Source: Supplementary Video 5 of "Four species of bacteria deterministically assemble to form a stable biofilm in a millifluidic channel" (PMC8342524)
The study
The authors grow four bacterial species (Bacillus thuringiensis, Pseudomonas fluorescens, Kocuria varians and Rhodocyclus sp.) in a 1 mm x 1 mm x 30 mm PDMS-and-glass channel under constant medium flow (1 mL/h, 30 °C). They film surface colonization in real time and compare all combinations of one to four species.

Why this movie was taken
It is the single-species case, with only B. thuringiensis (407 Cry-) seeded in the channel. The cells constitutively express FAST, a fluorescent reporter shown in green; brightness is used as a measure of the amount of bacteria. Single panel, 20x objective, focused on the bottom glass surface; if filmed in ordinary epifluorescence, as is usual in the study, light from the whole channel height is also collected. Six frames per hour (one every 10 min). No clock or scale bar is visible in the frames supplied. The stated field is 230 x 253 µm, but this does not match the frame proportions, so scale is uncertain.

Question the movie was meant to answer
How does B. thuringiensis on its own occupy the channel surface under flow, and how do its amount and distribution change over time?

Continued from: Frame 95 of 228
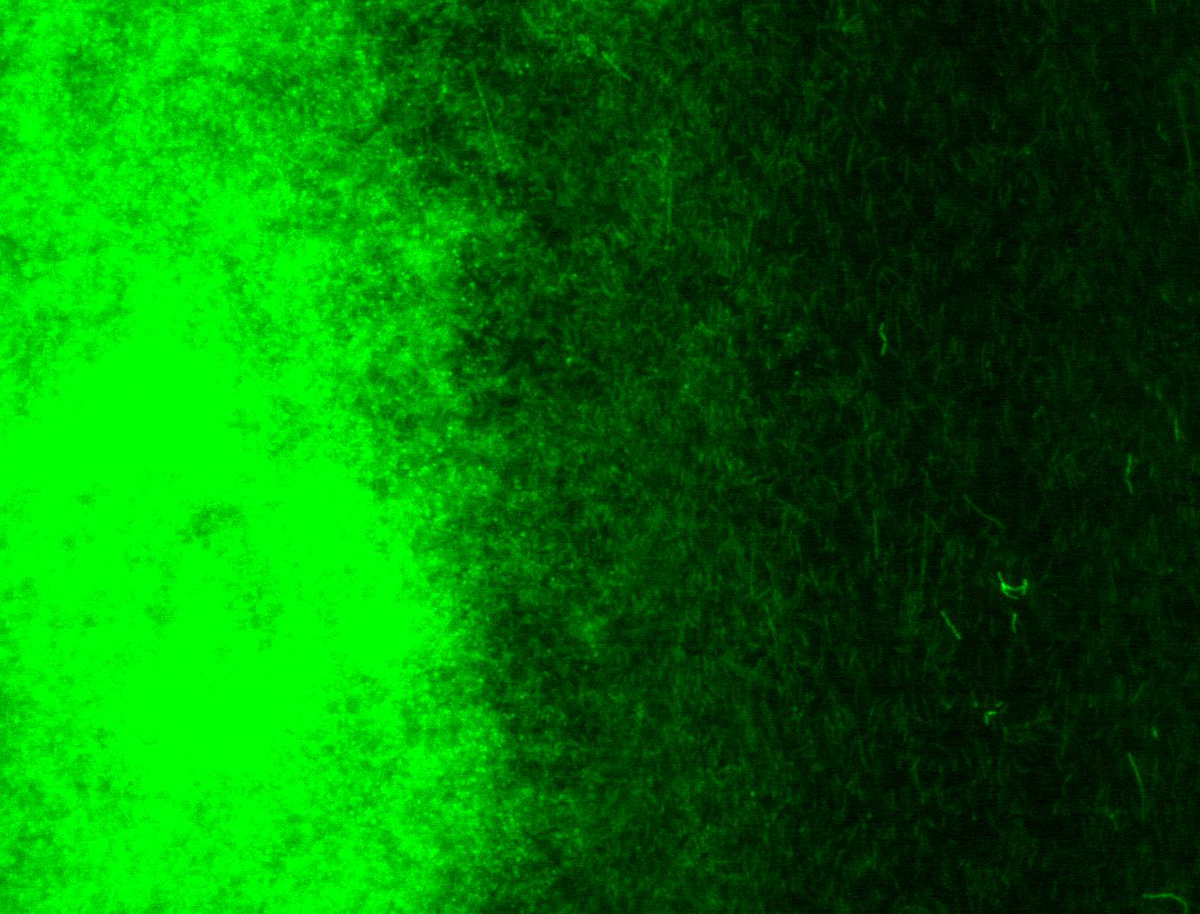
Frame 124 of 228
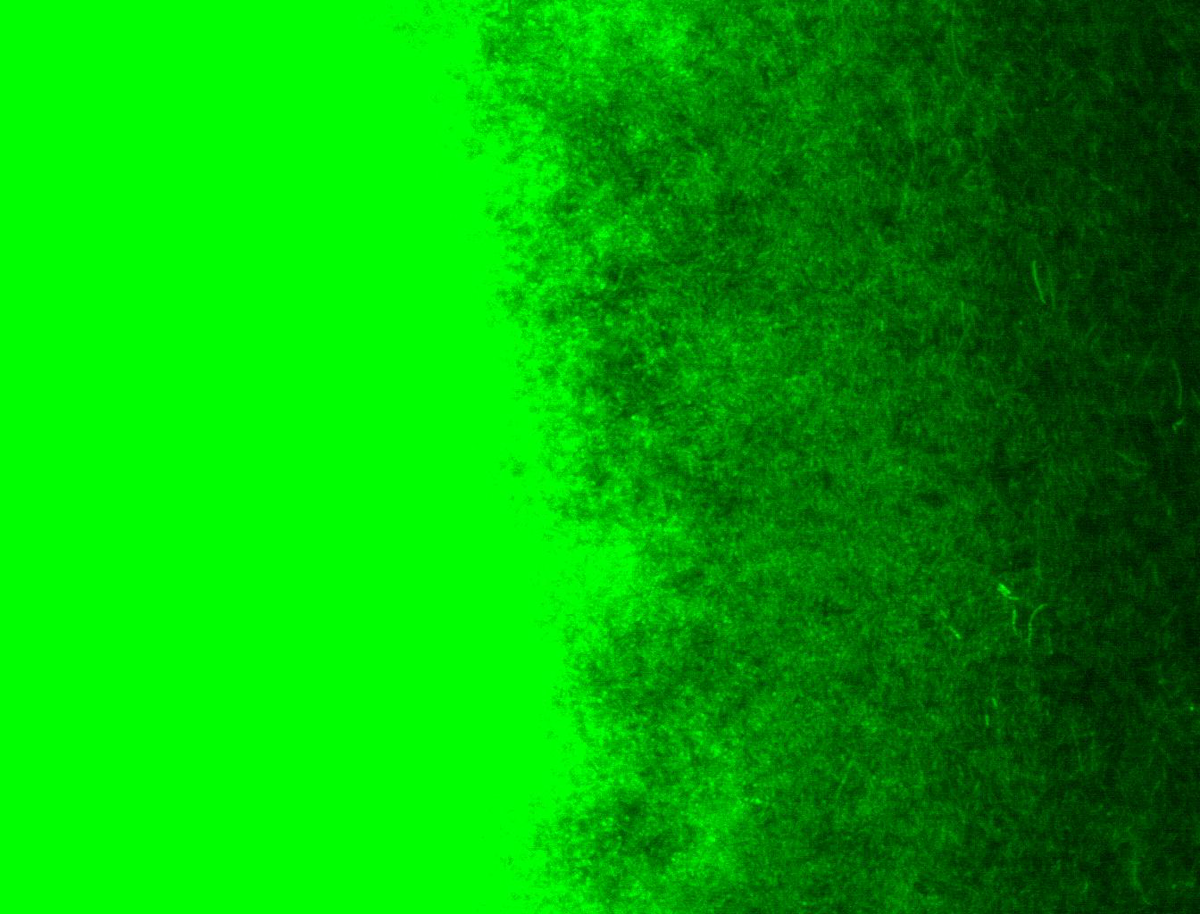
The biofilm now spreads as well as thickens, and the carpet has begun building its own mass. Over the first 100 minutes or so, the patchy upper zone and remaining gaps fill until FAST signal is clipped almost throughout, so later interior growth cannot be followed. The front then creeps forward by roughly a tenth of the field width in about three hours; some of this may simply be more margin reaching the display limit.

Ahead of it, small clusters hold their places for hours and strengthen, and one near mid-front is joined by the main mass. This points to local retention of daughters, with the front advancing partly by merging. The thickened biofilm probably slows nearby flow and sheds chains that lodge there.

Carpet signal rises in a gradient, weakest at the far side. Near the front, the granular clusters support real cells. On the far side the glow rises several-fold but the fine texture of individual chains only by less than half, so much of that gain is diffuse: cells held above the glass, or stray light from the biofilm. A kinked chain disappears and a new pair settles, so exchange continues. My earlier view that retention favours depth over spread no longer holds.

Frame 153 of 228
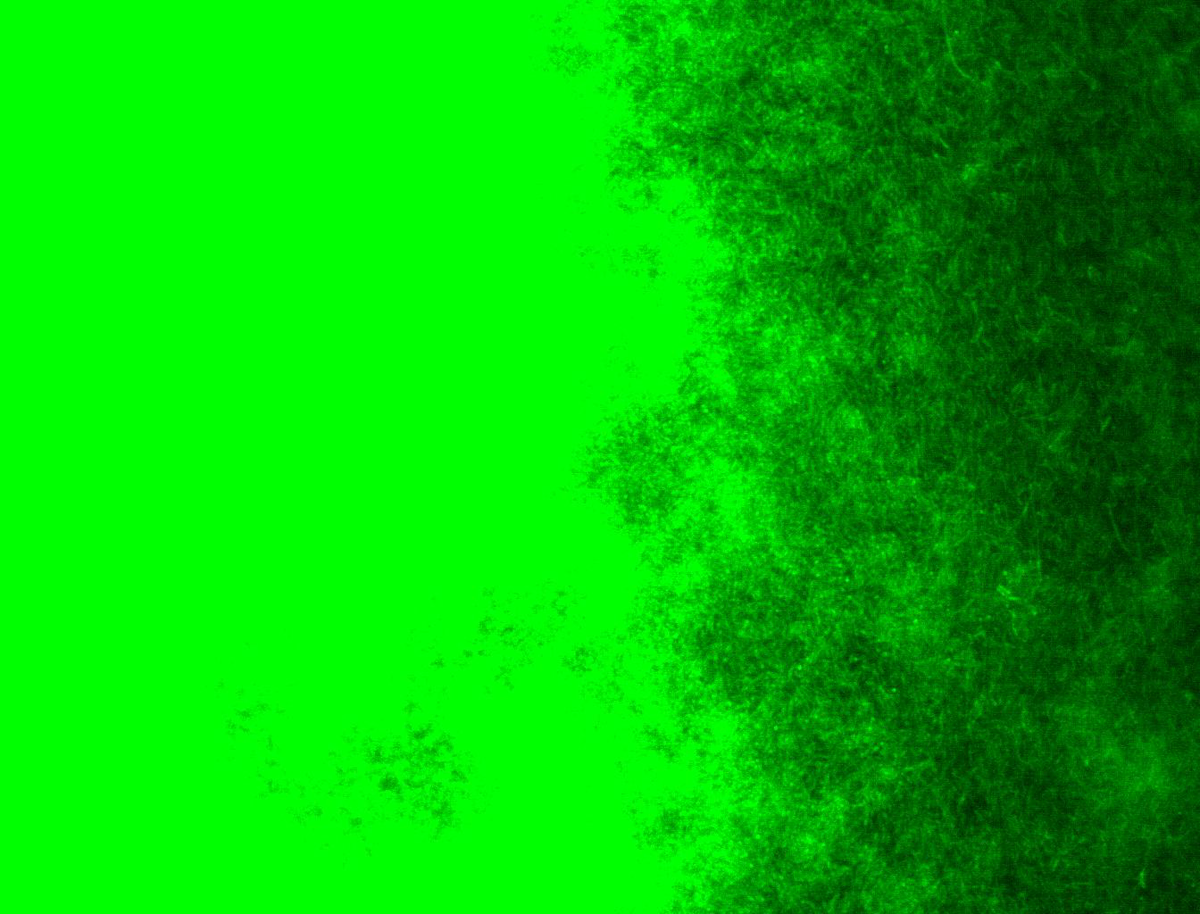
The biofilm advances over the carpet and then stalls, and its dense interior begins to lose signal. The front gains roughly a tenth of the field in the first three hours by filling bays and absorbing bright patches just ahead; over the last 110 minutes it makes no further net gain and its edge becomes more ragged. In the last half hour, granular dim patches open well behind the lower front, where FAST had been clipped. Local sloughing of overlying chains fits this patchiness, though death, lower FAST per cell or poor fluorogen supply could also contribute. Because of clipping, the decline may have begun earlier.

Out-of-focus clouds also appear over the carpet. Near the upper front, two separate clouds an hour apart each show in a single frame and are gone ten minutes later, and another bright patch does the same near mid-front. Each lasted less than 20 minutes, too briefly for growth, so they are probably loosely held clumps or streamers swept past or briefly caught. A smaller cloud toward the far side persists and shifts. The far carpet brightens modestly; the long-lived chain pair disappears and the branched cluster shrinks, so turnover continues there.

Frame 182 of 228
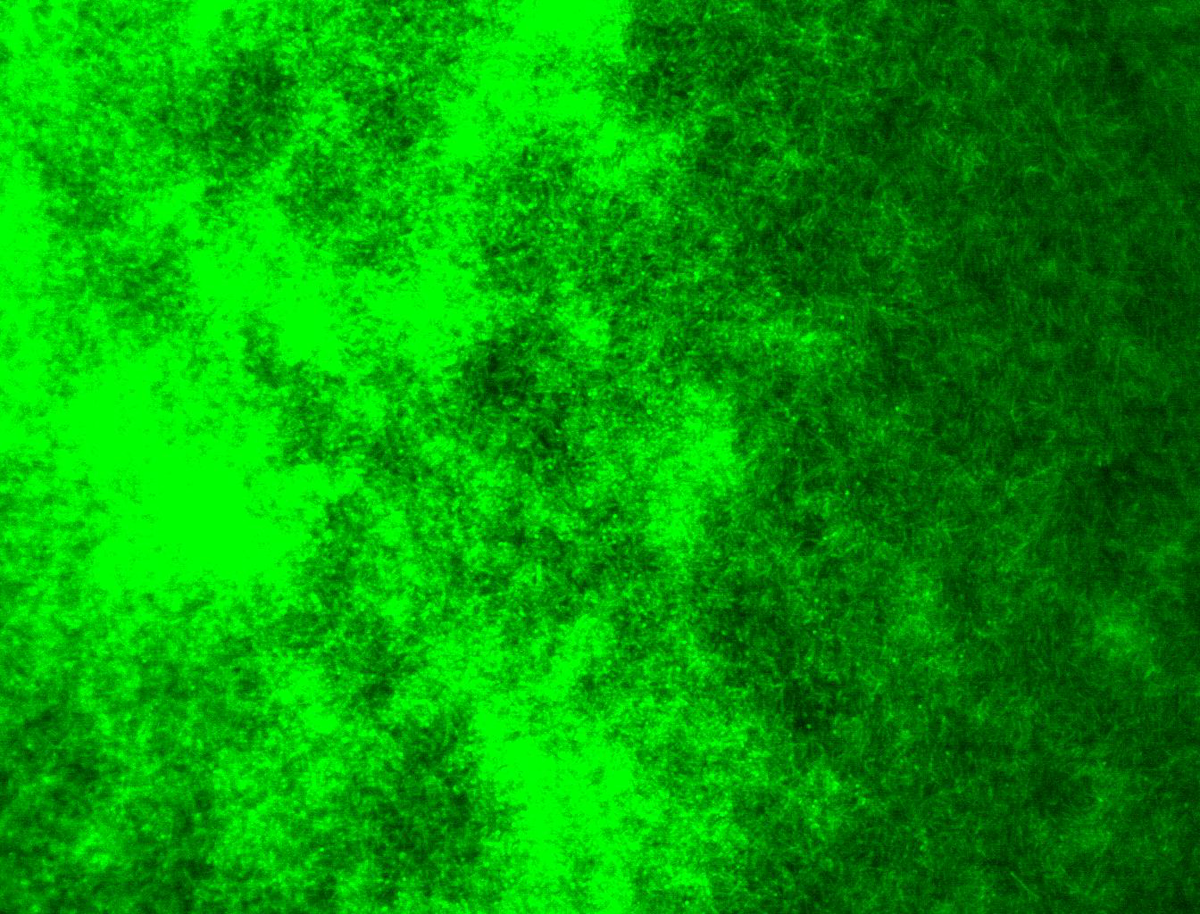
The biofilm has moved from accumulation to widespread loss of FAST signal, while the thin carpet persists. Over nearly five hours, the lower dim patches first widen and join into a band; loss then reaches the sheltered lower side and, mostly in the second half, the upper zone. Only islands remain clipped, including several along the old front, so the mass is hollowing out behind its margin rather than simply eroding from its exposed edge.

The loss spreads over hours, which suits progressive thinning, but it is uneven: dense patches brighten or dim from one frame to the next along the way. Several diffuse clouds, the broadest just ahead of the front, each show for a single frame, so loose material is passing overhead or lodging for less than 20 minutes. Repeated detachment of small masses could therefore add up to the steady decline. Chains may also be dispersing as nutrients or oxygen run short in the deep stack, and lysis, sporulation or lower FAST per cell could look the same. A general fluorogen failure is unlikely because the far carpet does not dim.

The thinned zone keeps a dense, grainy texture, not bare glass, so many cells remain, and one deep patch partly refills.

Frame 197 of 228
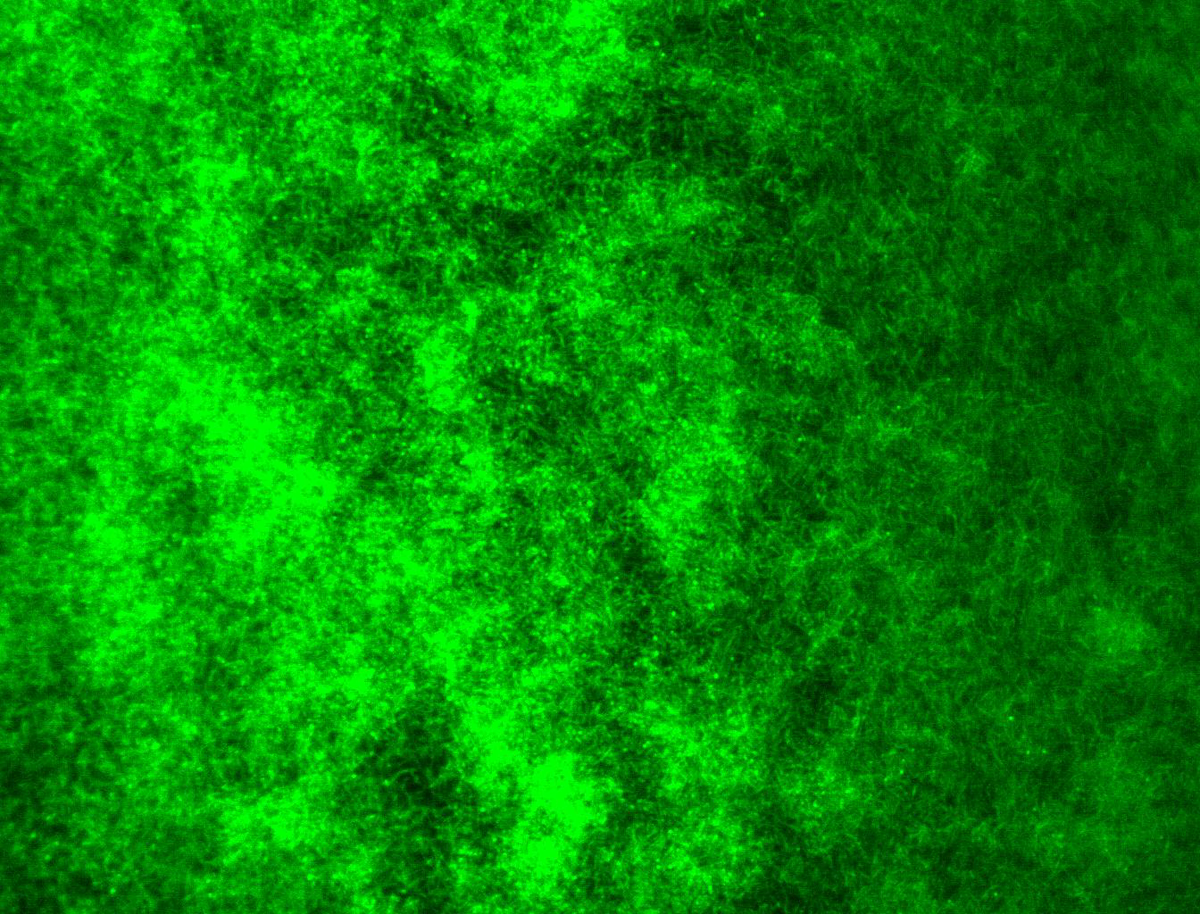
The biofilm keeps losing its deep stacks, mostly by gradual thinning. Over 2.5 hours, FAST signal fades in the upper zone and the islands along the old front. The largest core, on the sheltered side, stays at its site but shrinks: its clipped area falls by about half in a little over two hours. In the last ten minutes most of what was clipped drops below the display limit, leaving a grainy patch that is still brighter than its surroundings. So sudden a dimming is too fast for starvation, sporulation or FAST dilution. An overlying mass probably shifted or sloughed off, but one frame cannot show which, or whether the change lasts.

Loose material is plentiful. A cloud over the upper sheltered zone, a bright patch at the lower sheltered corner, a haze over the sheltered side and a cloud ahead of the upper front each brighten and fade within about 10 to 20 minutes, probably clumps passing in the flow or lodging briefly. Detachment upstream or nearby therefore goes on alongside the thinning.

The far carpet does not dim, and its small cloud stays in place. Dense cells remain throughout the thinned zone, so *B. thuringiensis* is shedding depth while keeping most of its hold on the surface.

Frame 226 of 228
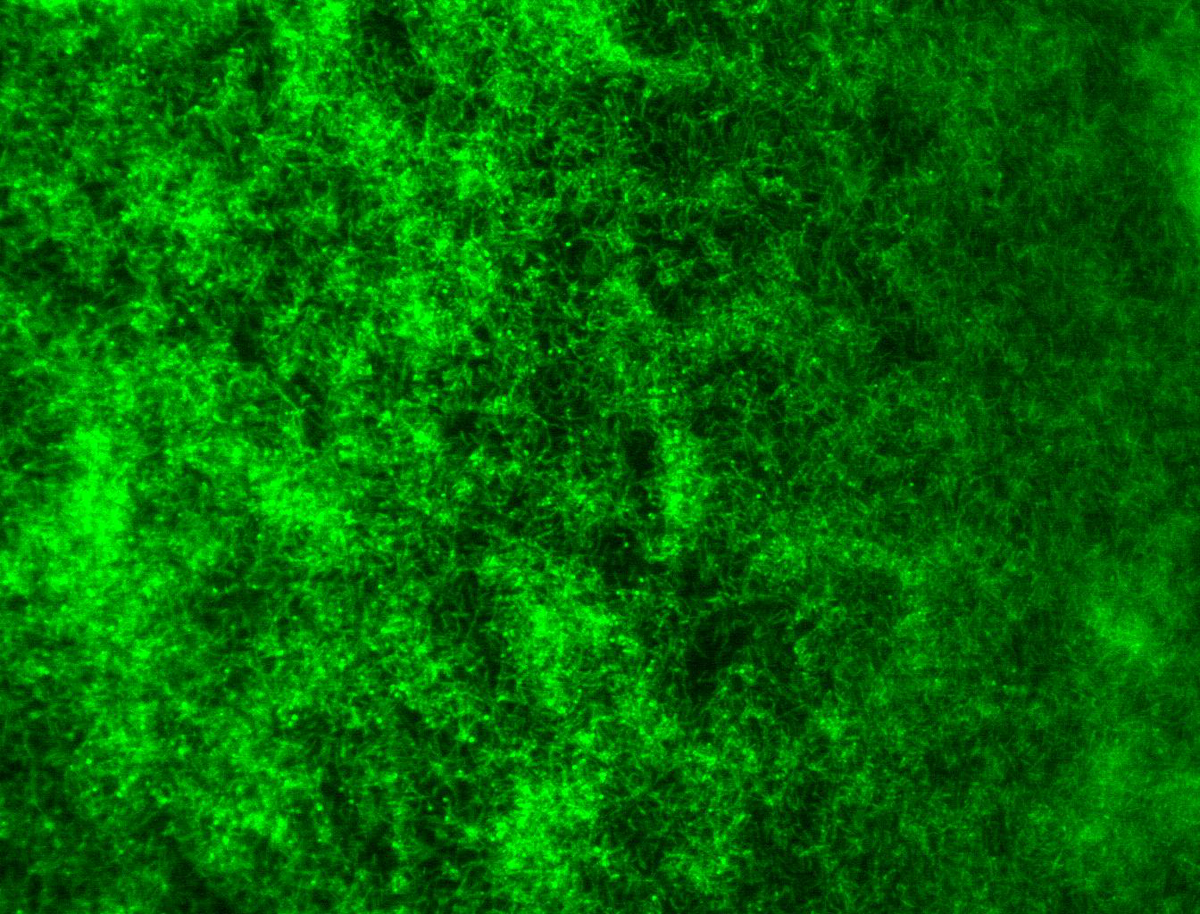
The biofilm is thinning toward a chain mesh, while the opposite margin starts to collect material. Over nearly five hours, FAST signal falls across most of the former mass, but not smoothly. The core on the sheltered side brightens again within the first ten minutes, at nearly the same site, so its sudden dimming was not a clean, final detachment. It then extends toward the old front, splits and disperses over about two hours. A patch nearer the sheltered edge strengthens and partly persists.

Bright masses also flare and vanish. The largest enters at the upper sheltered corner roughly midway, lies farther into the zone ten minutes later and is gone after another ten. Overlying material is evidently loose, lodging briefly and leaving in flow.

As the haze clears, individual chains and compact bright points become visible. This fits loss of stacked cells better than uniform FAST dilution, though lysis or sporulation could contribute. Small dark gaps open among the chains, especially near the old front; they may be patches of lost surface cells or just openings in a moving mesh.

The far carpet persists, its cloud remains, and a brighter mass appears at the far edge about midway. Biomass is becoming less one-sided, mainly because the thick side is losing depth.

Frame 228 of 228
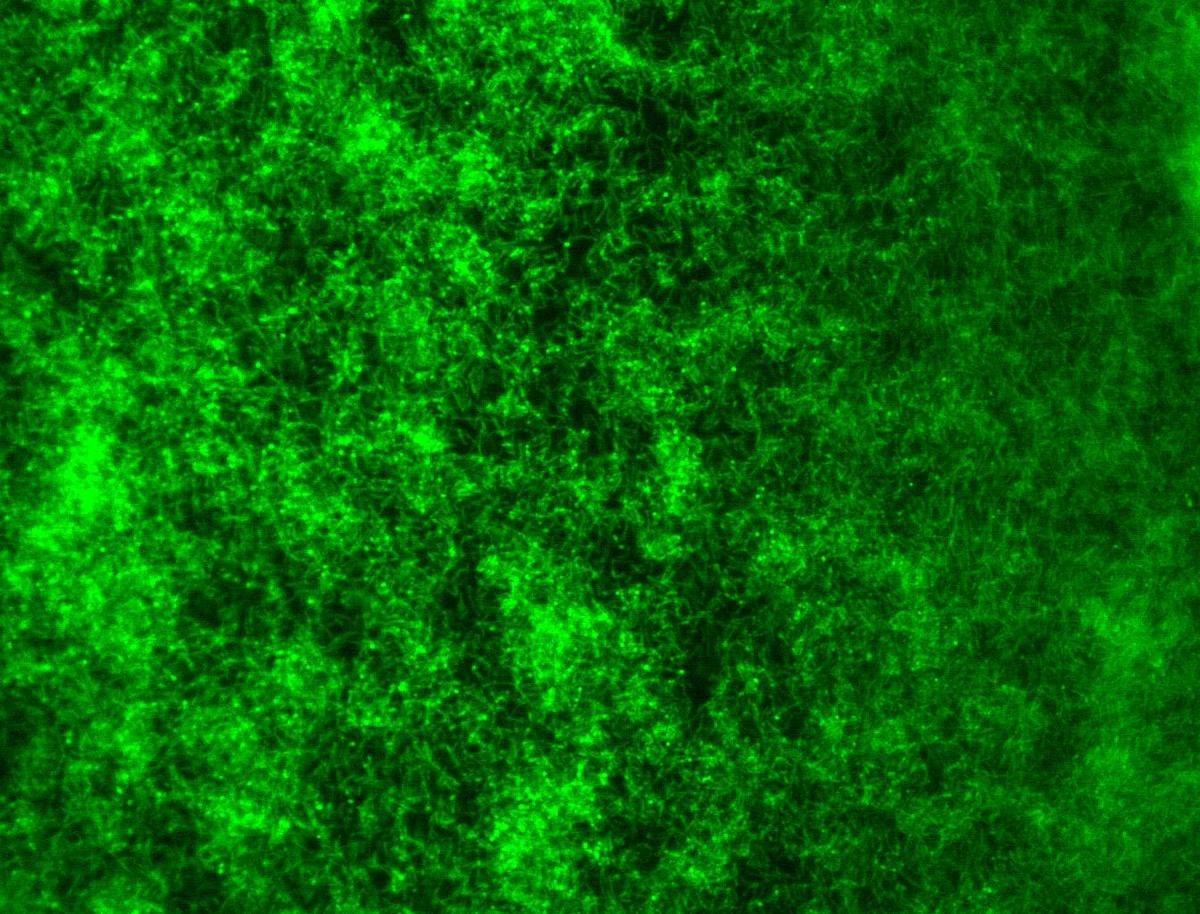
The remaining biofilm behaves as a loose mesh that keeps rearranging, with no clear net gain or loss over these 20 minutes. On the former thick side, a pair of dark gaps crossed by a straight chain is largely covered within ten minutes, while a dense patch nearby disperses just as quickly. Division is too slow to explain this, so chains are probably sliding or swaying on partial anchors, and some gaps are just openings in a moving mesh rather than bare glass. A small cloud over the carpet shows for one frame only, so loose material still passes.

Several denser clusters, including the sheltered-side patch and those along the old front, keep their places, as does the mass at the far edge, so anchorage remains uneven.

After about 38 hours, *B. thuringiensis* alone still occupies nearly the whole field. It has lost much of the one-sided depth it built, probably mainly through detachment, although lower FAST signal per cell remains possible.

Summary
*Bacillus thuringiensis* must attach and retain its daughters faster than flow removes them. Scattered founders (0 h) multiplied into a thin, loose carpet, mostly within about 2.5 h, and by about 5 h its rods and chains shared one axis. Most carpet chains rearranged or were replaced every ten minutes; only a few stayed anchored for hours. From about 7 to 9 h, chains tangled along one side. FAST signal there rose several-fold by about 11 h and was clipped in the cores by about 16 h, consistent with stacking that traps progeny. The front barely moved at first, then crept over the carpet until about 24 h, partly by merging with clusters ahead of it. The carpet stayed much thinner, though its signal also rose later, on the far side largely as diffuse glow.

From about 25 h the biofilm lost FAST signal, first in patches behind its front. The net loss took hours, but dense masses repeatedly appeared or vanished within 10 to 20 minutes. The largest core shrank, dimmed abruptly near 33 h, brightened again ten minutes later and then dispersed over about two hours. By 38 h a moving mesh of chains and clusters covered nearly the whole field. Detachment probably dominated, although lysis, sporulation or lower FAST per cell could contribute.

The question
Alone, *B. thuringiensis* occupies the surface in two steps: rapid thin coverage, then slow, one-sided thickening, followed by partial loss that leaves the surface covered. Frames 1 and 30 show the carpet forming; 57 to 95, the one-sided build-up; 124 and 153, the spread and first decline; 182 to 228, thinning toward a more even layer.

The movie answers the distribution question clearly for this field and the amount question only partly. Clipping hides the size and timing of the peak, brightness also depends on FAST per cell and bound fluorogen, and one plane cannot measure thickness. A single field cannot show whether the pattern repeats; the authors' legend describes massive detachment as random and replicates as variable.

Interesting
1. Thickening starts on one side and stops at a front roughly parallel to the carpet's axis. Gentler shear near a side wall could favour retention. No wall is visible here, but in the study's four-species movies, where one is in view, the densest mass also lies along the wall with a front roughly parallel to it. I am confident of the asymmetry and fairly inclined to the wall, but the cause is untested. Map the whole channel width, track beads to measure flow, and vary the flow rate.

2. The biofilm thins behind its front while islands along the old front persist for hours, and loose masses come and go throughout. This could reflect weakened, sloughing stacks or starvation-driven dispersal. Sporulation is also plausible by this age: in static biofilms of strain 407 it began at about 20 h in the ring and after 36 h in the pellicle [PMC4971082]. The pattern is fairly certain; the mechanism is not. Combine unsaturated confocal stacks with effluent counts, death and oxygen probes, and a sporulation reporter, which would also test whether the late bright points are spores.

3. Carpet chains and thick-zone chains both rearrange within ten minutes, yet only the tangled zone accumulates. Crossing chains may catch one another and trap daughters, with matrix strengthening the hold later. I am moderately sure entanglement matters and unsure about matrix. Compare mutants that separate after division or lack matrix, and film at intervals of seconds.

